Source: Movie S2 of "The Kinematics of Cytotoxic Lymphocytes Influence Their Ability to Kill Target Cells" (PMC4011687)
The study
The authors culture primary keratinocytes (skin cells) from newborn mice, add cytotoxic CD8+ T cells, and use long time-lapse microscopy to follow T cell movement, cell contacts and apoptosis.

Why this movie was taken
It shows one co-culture condition. According to the caption, the T cells are effector memory phenotype cells, made by prolonged stimulation with peptide-loaded feeder splenocytes and SIINFEKL (an ovalbumin peptide), and the keratinocytes present that peptide. The text also cites this movie when describing cultures without peptide, so the peptide condition is unsure. Single panel, merged brightfield, green and red. Green is EGFP, carried by the T cells (about 7 µm). Red is SR-FLIVO, a dye in the medium that fluoresces when caspase-3 is activated, the authors' sign of apoptosis, in either cell type. Keratinocytes are larger (about 15-17 µm when red) and not green; a few fibroblasts may be present. The printed clock runs from 0:00:00 to 30:08:24, about 16 min per frame over 114 frames. Scale bar 50 µm.

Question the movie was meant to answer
Over about 30 h, how do the T cells move and interact with the keratinocytes, and does caspase-3 signal change in either cell type, when and where?

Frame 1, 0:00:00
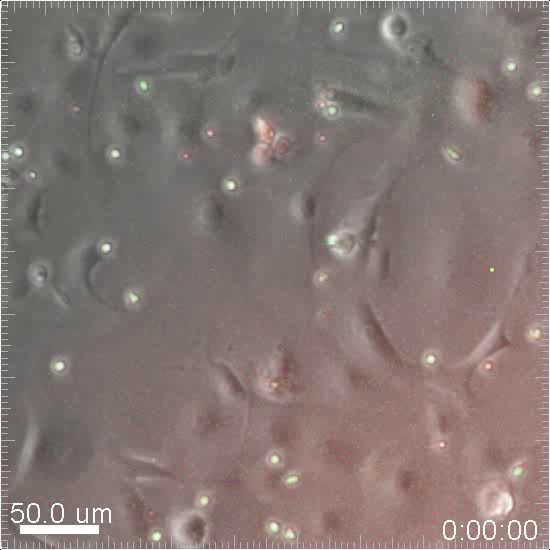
This culture pairs skin keratinocytes, the potential targets, with effector memory CD8+ T cells, which are primed to kill. A CD8+ T cell normally crawls over its targets, sampling MHC class I with its receptor. If it recognises SIINFEKL, it stops, forms a synapse and releases perforin and granzymes, which can activate caspase-3 in the target. FLIVO reports that last step, so the movie tests whether contacts are brief or lasting, and whether death follows in the keratinocytes or in the T cells themselves. The uncertain peptide condition means that contact alone cannot be read as recognition.

At the start, roughly two dozen small EGFP-positive T cells lie scattered over a thin layer of flat, spread cells. Most are round and solitary; a few are elongated, which suggests motility but cannot prove it in one frame. One T cell sits against a larger rounded cell, and another beside FLIVO-positive fragments. Apoptosis is already present: a cluster of three FLIVO-positive bodies, probably keratinocytes, and a few other large cells carry signal, as do small specks that may be dead T cells or fragments. A T cell-sized body carrying both signals may be a dying T cell. These deaths predate the recording, so they set a baseline and cannot be credited to killing. The diffuse FLIVO haze is background.

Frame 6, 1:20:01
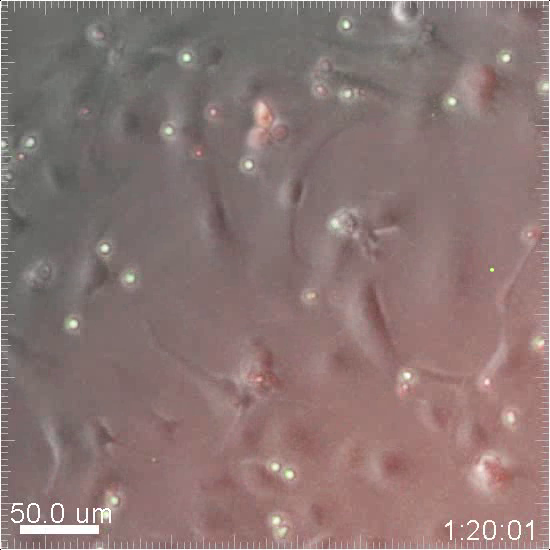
The T cells are searching locally more than engaging targets. Two solitary cells each shift about 35 µm in 80 min, roughly 0.4 µm/min net, slow for crawling T cells, although 16-min sampling could hide back-and-forth paths. FLIVO-positive bodies also move: one travels about 40 µm, apparently towed by a spread cell, so displacement alone does not prove T cell crawling. Two T cells meet beside a flat cell, then part, so that contact was brief.

The T cell beside the large central cell behaves differently, remaining attached or very close throughout. Its partner becomes granular and irregular by the end, which may be re-spreading, blebbing or early injury. Without FLIVO signal there, this is not yet evidence of killing.

The FLIVO-positive body now beside another T cell was already positive before they met, so that T cell did not trigger its caspase signal here. The original FLIVO-positive trio persists, and no followed T cell clearly gains signal.

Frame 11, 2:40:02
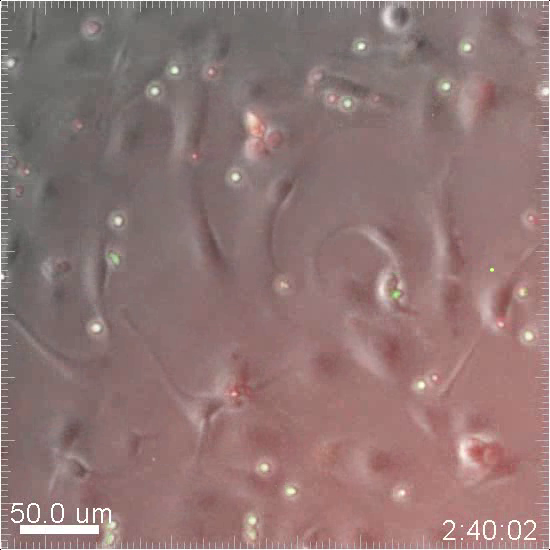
The large central cell is alive and crawling, with a T cell travelling on it. Its granular phase gives way to a compact body, which moves roughly 45 µm in 80 min, so sustained motility argues against the early injury I had considered. A second cell with a smooth, curved edge spreads around and beside it; by 2:24 the two outlines can be told apart, although they still touch. The T cell stays attached and, late in the interval, loses its round, refractile outline and flattens against its partner. Such flattening fits firm adhesion, perhaps synapse formation, but without FLIVO signal in the partner it does not show a lethal hit. A second T cell also becomes irregular against a spindle-shaped cell on the opposite side of the field, so this contact behaviour is not unique.

Elsewhere, a thin spread cell shortens its long processes and moves off, carrying a FLIVO-positive body about 40 µm, probably attached debris. The T cell beside another FLIVO-positive body stays close to it but does not clearly become positive itself. The FLIVO-positive trio persists, and I see no convincing new caspase activation at a T cell contact.

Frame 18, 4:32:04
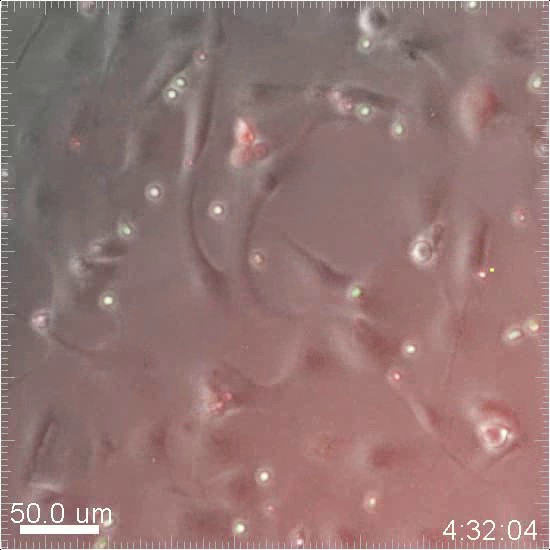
The central T cell has let its partner go without visible caspase-3 activation. After about 3.7 h together, it moves to the partner's edge, separates between 3:44 and 4:00, and by 4:16 flattens against a neighbouring spread cell. The former partner crawls, rounds and extends a process again, still FLIVO-negative. Long adhesion alone therefore did not produce detectable death here, although a late response remains possible. The curved cell that had lain alongside the partner moves clear from 3:12.

On the opposite side, the T cell that had become irregular rounds up again. The spindle-shaped cell it touched apparently divides: it rounds by 3:28, stays round at 3:44, shows two lobes at 4:00 and re-flattens from 4:16, with its older granular neighbour still visible as a third outline. It gains no FLIVO signal, even with T cells at either end, so rounding beside a T cell can be mitosis rather than attack.

Another T cell parts from its FLIVO-positive companion and remains negative, so proximity to dying material did not visibly trigger its death.

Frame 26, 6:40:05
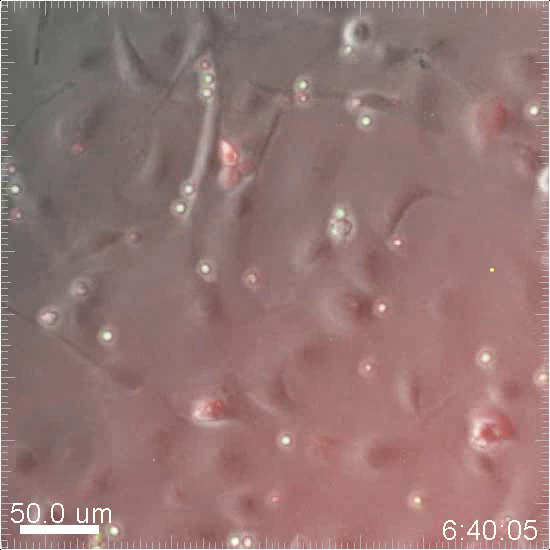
One T cell enters apoptosis in this interval, while the central T cell returns to its old partner. The dying cell is EGFP-bright while it passes an already FLIVO-positive body around 5:20. The two then move apart and stay separately visible; the T cell's EGFP falls from about 5:36 and is nearly gone by 6:40, as faint FLIVO signal begins to show. It is not attached to a refractile target at that time, so this looks like death of a T cell rather than part of a kill; the trigger is unknown.

Between 4:32 and about 5:36 the former partner crawls roughly 50 µm and rounds up, while the central T cell becomes round again, leaves the neighbouring spread cell and touches the partner by 6:08. At 6:40 it sits on the partner's edge. The partner is granular but FLIVO-negative, so this is serial contact without detectable killing; whether recognition or simple adhesion brings them together is unknown.

T cells also collect on other cells' surfaces. Two converge at the tip of a spindle cell, and another travels along a thin process with a FLIVO-positive body, perhaps carried by the cell beneath. The FLIVO-positive trio persists.

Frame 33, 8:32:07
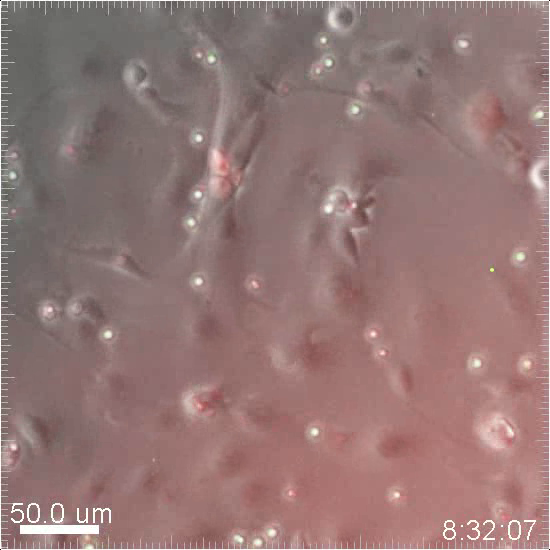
The central T cell is patrolling its partner's surface rather than holding one fixed synapse. From the top of the rounded cell at 6:40 it is over the lower part at 6:56, on one flank at 7:12, near the lower edge from 7:28 to 7:44, toward the other flank at 8:00 and back on the first flank by 8:16, still bright and FLIVO-negative. The FLIVO signal that appears on the partner at 8:16 is an arrival: an already positive body closes in from about 7:12, probably carried by the curved cell, which spreads beside the partner by 8:32. This is not evidence of killing.

Another T cell leaves the tip of the long spindle cell, goes about 20 µm, and returns by 8:16, so net displacement does understate T cell movement. Near the upper edge of the field, a T cell travels with a FLIVO-positive companion and keeps its EGFP.

One spread cell rounds up without FLIVO or an attached T cell, so rounding alone does not mean attack. The positive trio persists, and I see no convincing new caspase activation at a T cell contact.

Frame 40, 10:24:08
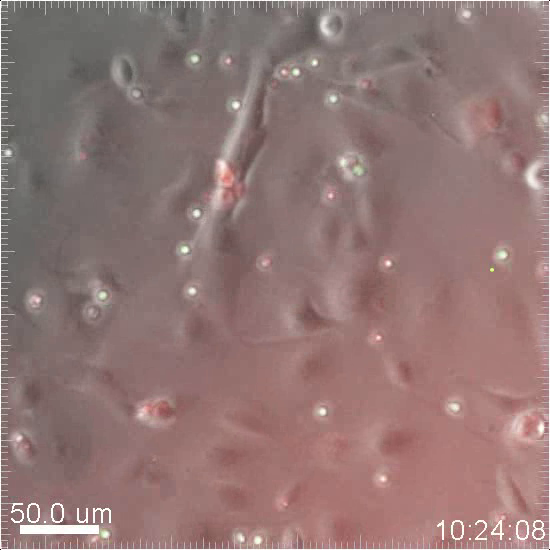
The central T cell is still circling its partner, now more than four hours after re-contact, without detectable killing. It moves from the flank to the lower edge by 8:48, is on the flank again at 9:20 and high on that side by 9:36, and is low again by 10:08. At 9:52 and 10:24 two EGFP-bright spots sit on the partner, so a stretched T cell or a second one is possible. The partner rounds, goes granular and re-forms, with no clear FLIVO signal of its own. The FLIVO-positive body detaches by 9:20 and stays outside, which supports reading it as a visitor. This mobile contact suggests adhesion without a stable stop, though weak recognition is not excluded.

Along the spindle cell, one T cell comes down toward the FLIVO-positive trio by 9:36, then turns back and climbs about 20 µm along the cell without passing it. Others stay beside or beyond the trio at the opposite end, all keeping EGFP. Near the top of that cell, a T cell separates from its FLIVO-positive companion, unharmed.

Bodies already FLIVO-positive also shift: one of a pair moves about 45 µm, mostly between 9:04 and 9:52, probably carried by cells beneath. I see no convincing new caspase activation.

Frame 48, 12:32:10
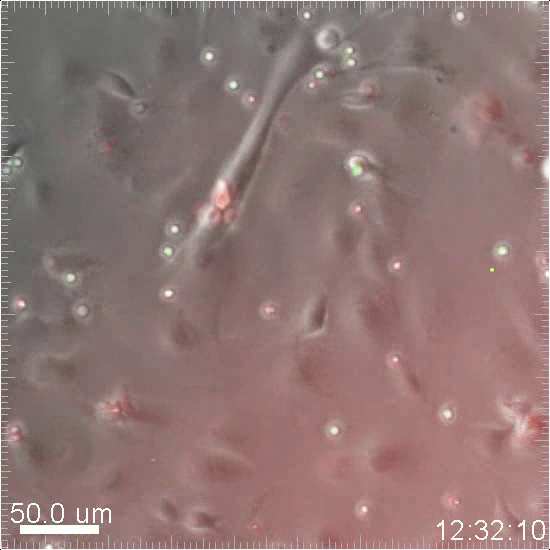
The central T cell appears to be shifting from patrol towards a more settled contact. It crosses its partner from flank to flank until 11:12, then keeps to the lower edge from 11:28. By 12:32 it overlaps the cell body, and its EGFP outline is irregular. This could be adhesion with synapse-like spreading, but the partner stays FLIVO-negative and puts out a short protrusion on its far side, so there is no evidence of killing.

Three T cells at the lower end of the long spindle cell shift 10-17 µm in much the same direction as that end and the FLIVO-positive trio move, so the cell probably carries them. At its other end, three T cells line up by 11:28, then gather beside a rounded cell. Another keeps its EGFP despite staying near a FLIVO-positive body for over an hour.

Two larger FLIVO-positive cells lose their compact outlines, one between 11:44 and 12:16, with no T cell visibly attached. They could be collapsing, or live cells spreading with positive debris. I see no convincing new caspase activation.

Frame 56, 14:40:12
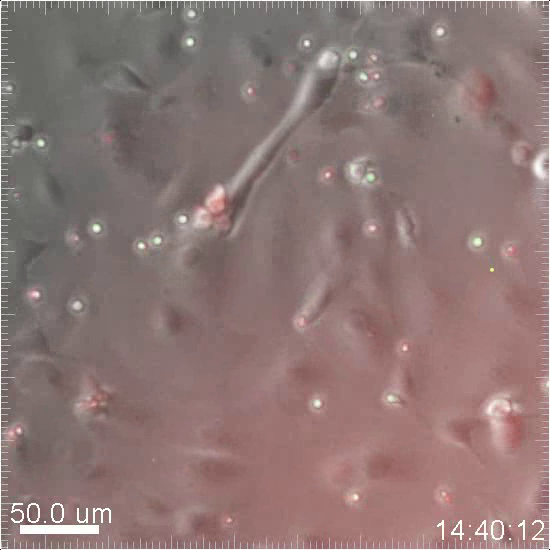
The central T cell is patrolling again, so the settled contact ended, while a second T cell apparently enters apoptosis elsewhere. The central cell moves from its partner's lower edge across the body by 13:20, to one flank by 13:36, over the upper edge at 14:08 and down the opposite flank by 14:24. The partner turns granular, sends out a long process at about 13:52 and rounds again without FLIVO signal of its own. An already positive body draws near, but the T cell keeps its EGFP.

Near the spindle cell's upper end, three EGFP-positive T cells and one FLIVO-positive body at 13:52 become two and two by 14:08, and all four remain separate. The changed body lies near where a yellowing T cell had been, so T cell death is the likeliest reading; no refractile target is attached to it.

T cells below the FLIVO-positive trio move independently. One closes on the trio while two pair up farther out, though the spindle cell's lower end barely shifts, so crawling contributes here.

At the field's edge, a cell beside T cells rounds at 14:08, becomes two-lobed at 14:24 and is flat again by 14:40 without FLIVO signal. Division is likely, though the edge hides part of it.

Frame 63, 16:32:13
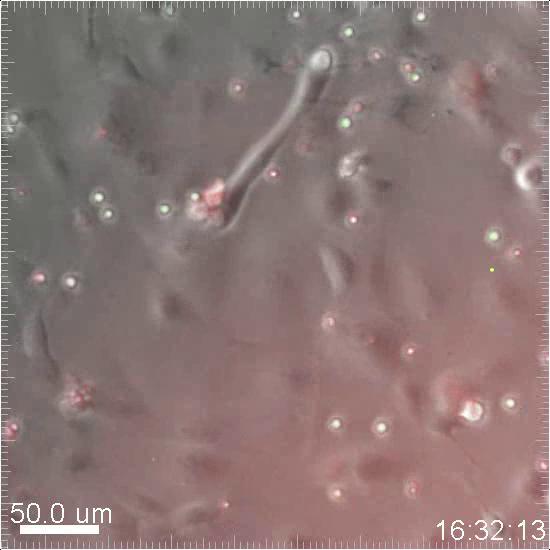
The central T cell has left its partner again, ending about nine and a half hours of mobile contact without detectable killing. It still moves round the surface until 15:44, but by 16:00 it is more than 30 µm away, centre to centre, beside an already FLIVO-positive body. It covers about 22 µm in that 16 min, roughly 1.4 µm/min and faster than its earlier solitary neighbours. The partner turns granular again by 16:16 without its own FLIVO signal, so a delayed response remains possible. The EGFP-bright T cell shows no clear FLIVO signal.

T cells also exchange neighbours near the FLIVO-positive trio: one climbs onto the trio, while the pair splits between 16:00 and 16:16, one member joining a third T cell. Near the spindle cell's upper end, a T cell and its FLIVO-positive companion travel about 30 µm together, probably attached or carried by a cell beneath.

One spread cell rounds by 15:28 and is flat by 16:00, with no FLIVO or attached T cell. I see no convincing new caspase activation.

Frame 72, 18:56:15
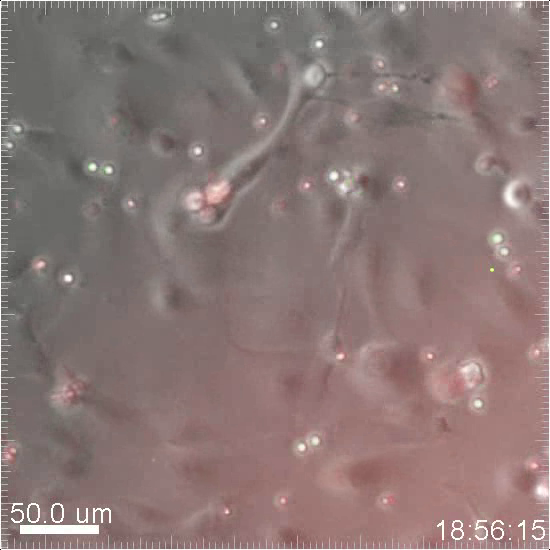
A cell below the central pair divides, and another T cell dies, while the central T cell revisits its partner. The dividing cell shortens from a spindle, is round by 17:36 and becomes two equal round daughters side by side at 17:52; these spread by 18:08 and move apart by 18:56. The FLIVO-positive body beside them was already positive and is apparently carried along with one daughter. Keratinocytes or fibroblasts therefore still proliferate among the T cells.

The central T cell closes a gap of about 25 µm by 17:36, stays on the upper edge until 18:08, reaches the opposite side by 18:40 and appears on a flank at 18:56. This repeated return suggests local attraction or retention by adhesion, but not a stable killing stop. The partner becomes more irregular and fragmented-looking, so blebbing or injury is possible, yet it shows no clear FLIVO signal of its own.

Other T cells re-pair, and one leaves the FLIVO-positive trio. In the group to the left, the third T cell, already the weakest in EGFP, shrinks by 18:08, turns faintly FLIVO-positive by 18:24 and clearly positive by 18:56. Its two neighbours stay EGFP-bright and no target is attached, so this is best read as T cell apoptosis.

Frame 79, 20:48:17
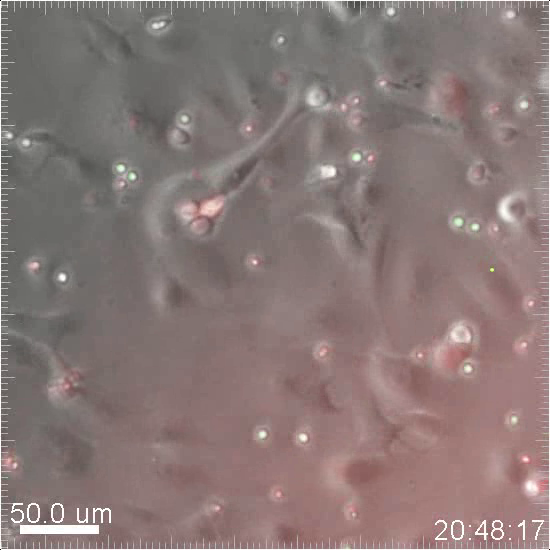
The central T cell loosens its hold on its partner again, without detectable killing. Its EGFP is obvious by 19:12, so the dim view at 18:56 was not lasting loss, and by then the pair are already separating. The partner pulls away irregularly, about 30 µm off by 20:16, returns close to the T cell by 20:32, then contracts to a small, angular body by 20:48. Retraction or FLIVO-negative injury could explain this. An already positive body beside the T cell is not its death signal.

Another T cell finds a new contact: it moves about 25 µm and settles by 20:00 against a cell that turns round and refractile by 20:16, still without clear FLIVO signal.

Near the left pair, the T cell that became FLIVO-positive stays positive and joins two EGFP-bright neighbours, which are unharmed by the contact. One FLIVO-positive, T cell-sized body shifts nearly 60 µm, probably carried, at a speed matching T cells. I see no convincing caspase activation at a T cell contact.

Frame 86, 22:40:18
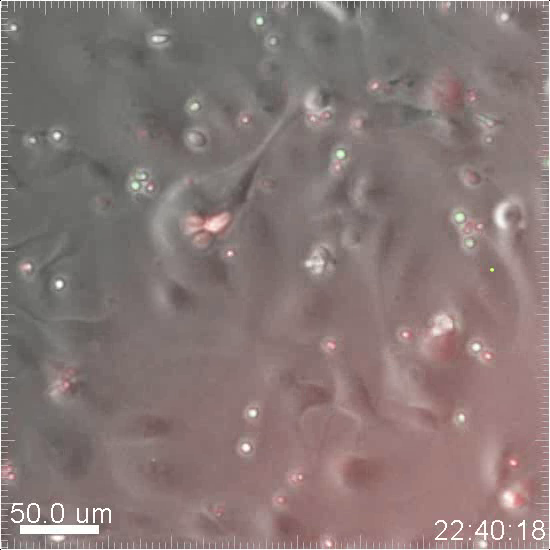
The central pair has come apart, and the partner looks alive. After contracting at 20:48, it spreads irregular protrusions by 21:04 and crawls away, about 55-60 µm by 22:40, alternating between angular, compact and granular shapes without FLIVO signal. That sustained movement weakens my FLIVO-negative injury reading and fits motility with membrane ruffling or blebbing. The EGFP-bright T cell stays behind with a FLIVO-positive body, shifting only about 10 µm net. Its failure to follow favours local adhesion over strong attraction.

The newer contact also ends without detectable killing: the T cell beside the round cell leaves its surface, becomes irregular from 21:52 and sits about 20 µm away, centre to centre, while that cell remains round and FLIVO-negative.

Near the left pair, the FLIVO-positive neighbour persists as both T cells keep EGFP. Another T cell leaves an already positive large cell. One rounded cell farther up looks more FLIVO-positive at 22:40, with no T cell attached; this could be independent apoptosis or overlapping debris.

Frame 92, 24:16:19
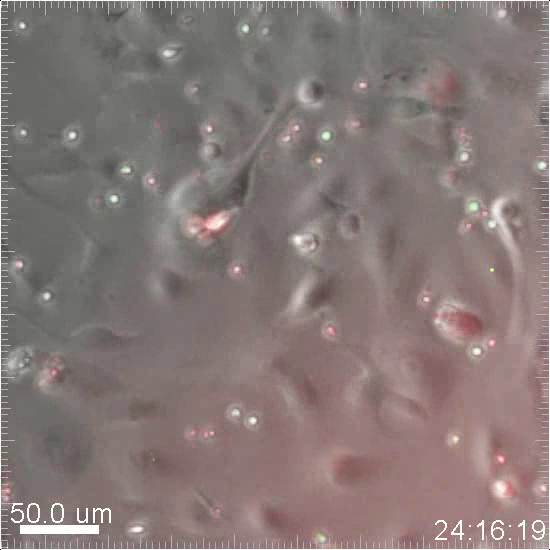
The T cell that left the round cell dies by apoptosis. It was already irregular; its EGFP goes between 22:56 and 23:12 as it shrinks, and FLIVO signal appears in the same body by 23:28-23:44. The other FLIVO-positive body nearby stays separately visible throughout, so replacement is unlikely. The round cell it had touched stays FLIVO-negative, so this T cell died without a visible kill.

Elsewhere T cells keep exchanging neighbours. The central T cell shifts about 15 µm and parts from its FLIVO-positive companion after 24:00, still EGFP-bright. Its former partner keeps changing shape, FLIVO-negative, without it, so the ruffling does not require an attached T cell. The left pair splits late, leaving its FLIVO-positive neighbour. In the right group, one T cell comes to lie against the edge of the curved cell's rounded end, which shows no clear signal.

At lower right, a granular cell overlying a diffuse FLIVO-positive body becomes one large oval with compact signal inside between 23:28 and 23:44. Engulfment, overlap or rounding of the dying cell are possible. A T cell lies nearby, but the signal predates this change, so it cannot be scored as a new kill.

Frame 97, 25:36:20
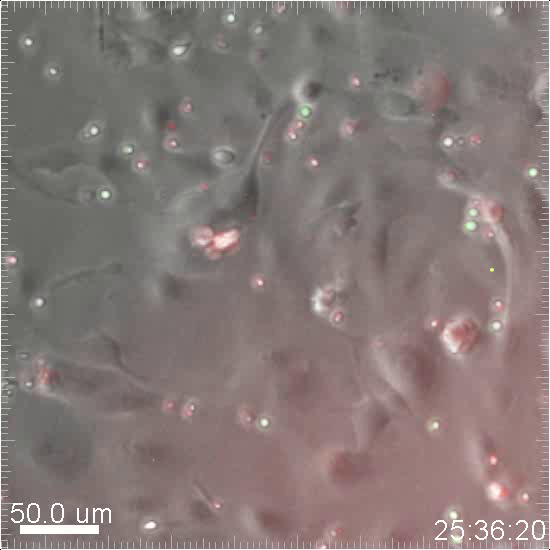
The clearest new caspase activation appears in this interval, once in each cell type. In the lower-central pair of T cells, one member dims from about 24:48 and becomes FLIVO-positive by 25:20, while its neighbour stays EGFP-bright. The nearby FLIVO-positive pair remains separate, which favours T cell apoptosis over replacement.

The curved cell's rounded end, until now free of signal, shrinks and loses its bright rim by 24:48, becomes FLIVO-positive at 25:04 and brightens steadily through 25:36. The signal fills the whole end, about 14 µm across, while the small positive bodies beside it remain separate, so this is caspase activation in place rather than a passing overlap. An EGFP-positive T cell had been against its edge from about 24:16, and two lie close by at 25:36. This is the best candidate for a kill, though the order of events cannot show that the T cell caused it.

The central T cell jumps about 20 µm between 24:32 and 24:48, then stays by the spindle cell's rounded tip. Its former partner meets a neighbouring cell, where a large, blebby outline appears briefly at 24:48, then emerges compact and FLIVO-negative. The large FLIVO-positive oval becomes rounder and lobed, fitting a dying cell that is condensing; its adjacent T cell leaves by 25:20.

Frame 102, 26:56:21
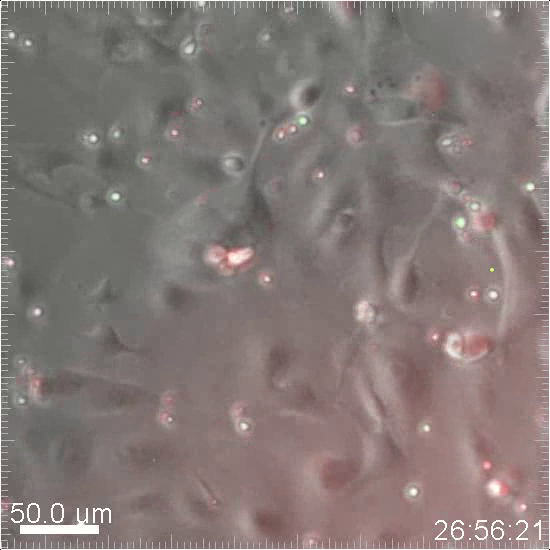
The curved cell still carries the FLIVO-positive body at its rounded end, which fits retained caspase activity better than a brief passing overlap. Yet its long process stays extended, so whole-cell apoptosis is not evident. The two EGFP-bright T cells there move apart to about 14 µm, still unkilled. The contact remains only a possible killing event.

The central T cell's probable former partner now overlaps the FLIVO-positive body it had beside it, which lies within its outline at 26:08. It moves about 20 µm and ends compact and lobed, with weak signal. Engulfment, overlap or its own apoptosis are possible; no T cell is visibly attached.

The large FLIVO-positive oval separates into a refractile, nearly FLIVO-negative part and a smoother positive part by 26:56. This weakens my reading of one condensing cell and favours a second cell overlapping or handling the dying one.

In the lower-central pair, the suspected dying T cell stays FLIVO-positive, while its neighbour's EGFP becomes harder to see. Another T cell travels about 30 µm, so motility persists.

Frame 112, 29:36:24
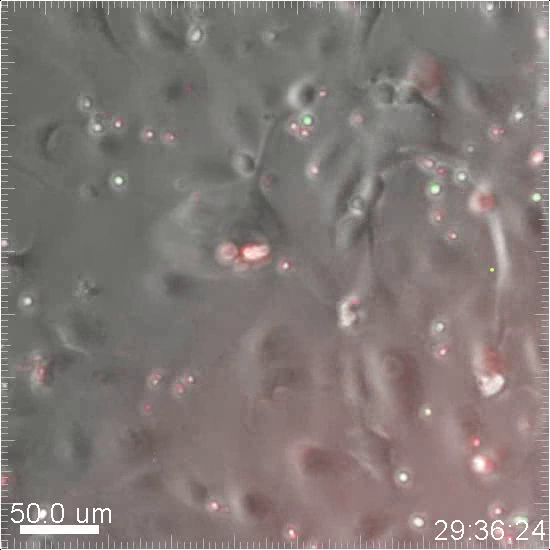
The curved cell's FLIVO-positive end now looks like a dying keratinocyte, with the T cells leaving it. The larger EGFP-bright T cell leaves by 27:28 and ends about 30 µm away; the smaller stays against it until about 28:16, then moves to about 20 µm away. The positive end stays round, while the long process narrows and brightens, perhaps retracting. Detachment after a kill is possible, but so is independent death.

The probable former partner keeps reshaping, with shifting FLIVO spots and no T cell attached, which favours carried or engulfed debris over its own apoptosis. Near the curved cell's lower end, the refractile body swings around the FLIVO-positive one, supporting two separate objects.

In the lower-central pair the second T cell also dies. It can be followed as it moves toward the row of positive bodies: its EGFP fades by 28:48 and it carries FLIVO by 29:36, when four small positive bodies lie there. This comes about four hours after its neighbour, with no target attached. Elsewhere a T cell moves about 34 µm by 27:28, then settles near another FLIVO-positive body without clear FLIVO signal: search continues late in the culture.

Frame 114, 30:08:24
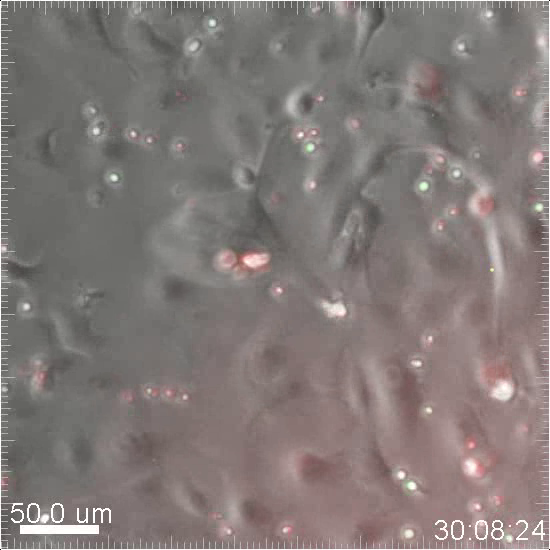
At the end, the culture is still searching rather than killing. An EGFP-bright T cell rounds a FLIVO-positive pair near the spindle cell's upper end, passing from above it to its side and then below, about 17 µm, without clear FLIVO signal itself. Lower right, one T cell becomes two about 10 µm apart between 29:52 and 30:08; division or an unseen arrival could explain this.

The former partner compacts by 29:52, then elongates. Its FLIVO signal is weaker, but no positive body is seen leaving it, so dropped debris is not shown and its own stress is not excluded. The curved cell's positive end persists as its T cells shift only slightly. The refractile body rounds up beside its FLIVO-positive neighbour. In the lower-central group, four positive bodies line up, perhaps along an underlying cell, still without convincing EGFP.

Over 30 h, mobile, repeated contacts rarely coincide with new caspase activation: one possible keratinocyte kill, against six T cells that went from EGFP-positive to FLIVO-positive, five of them traced. This suggests weak or absent recognition, but cannot settle the peptide condition.

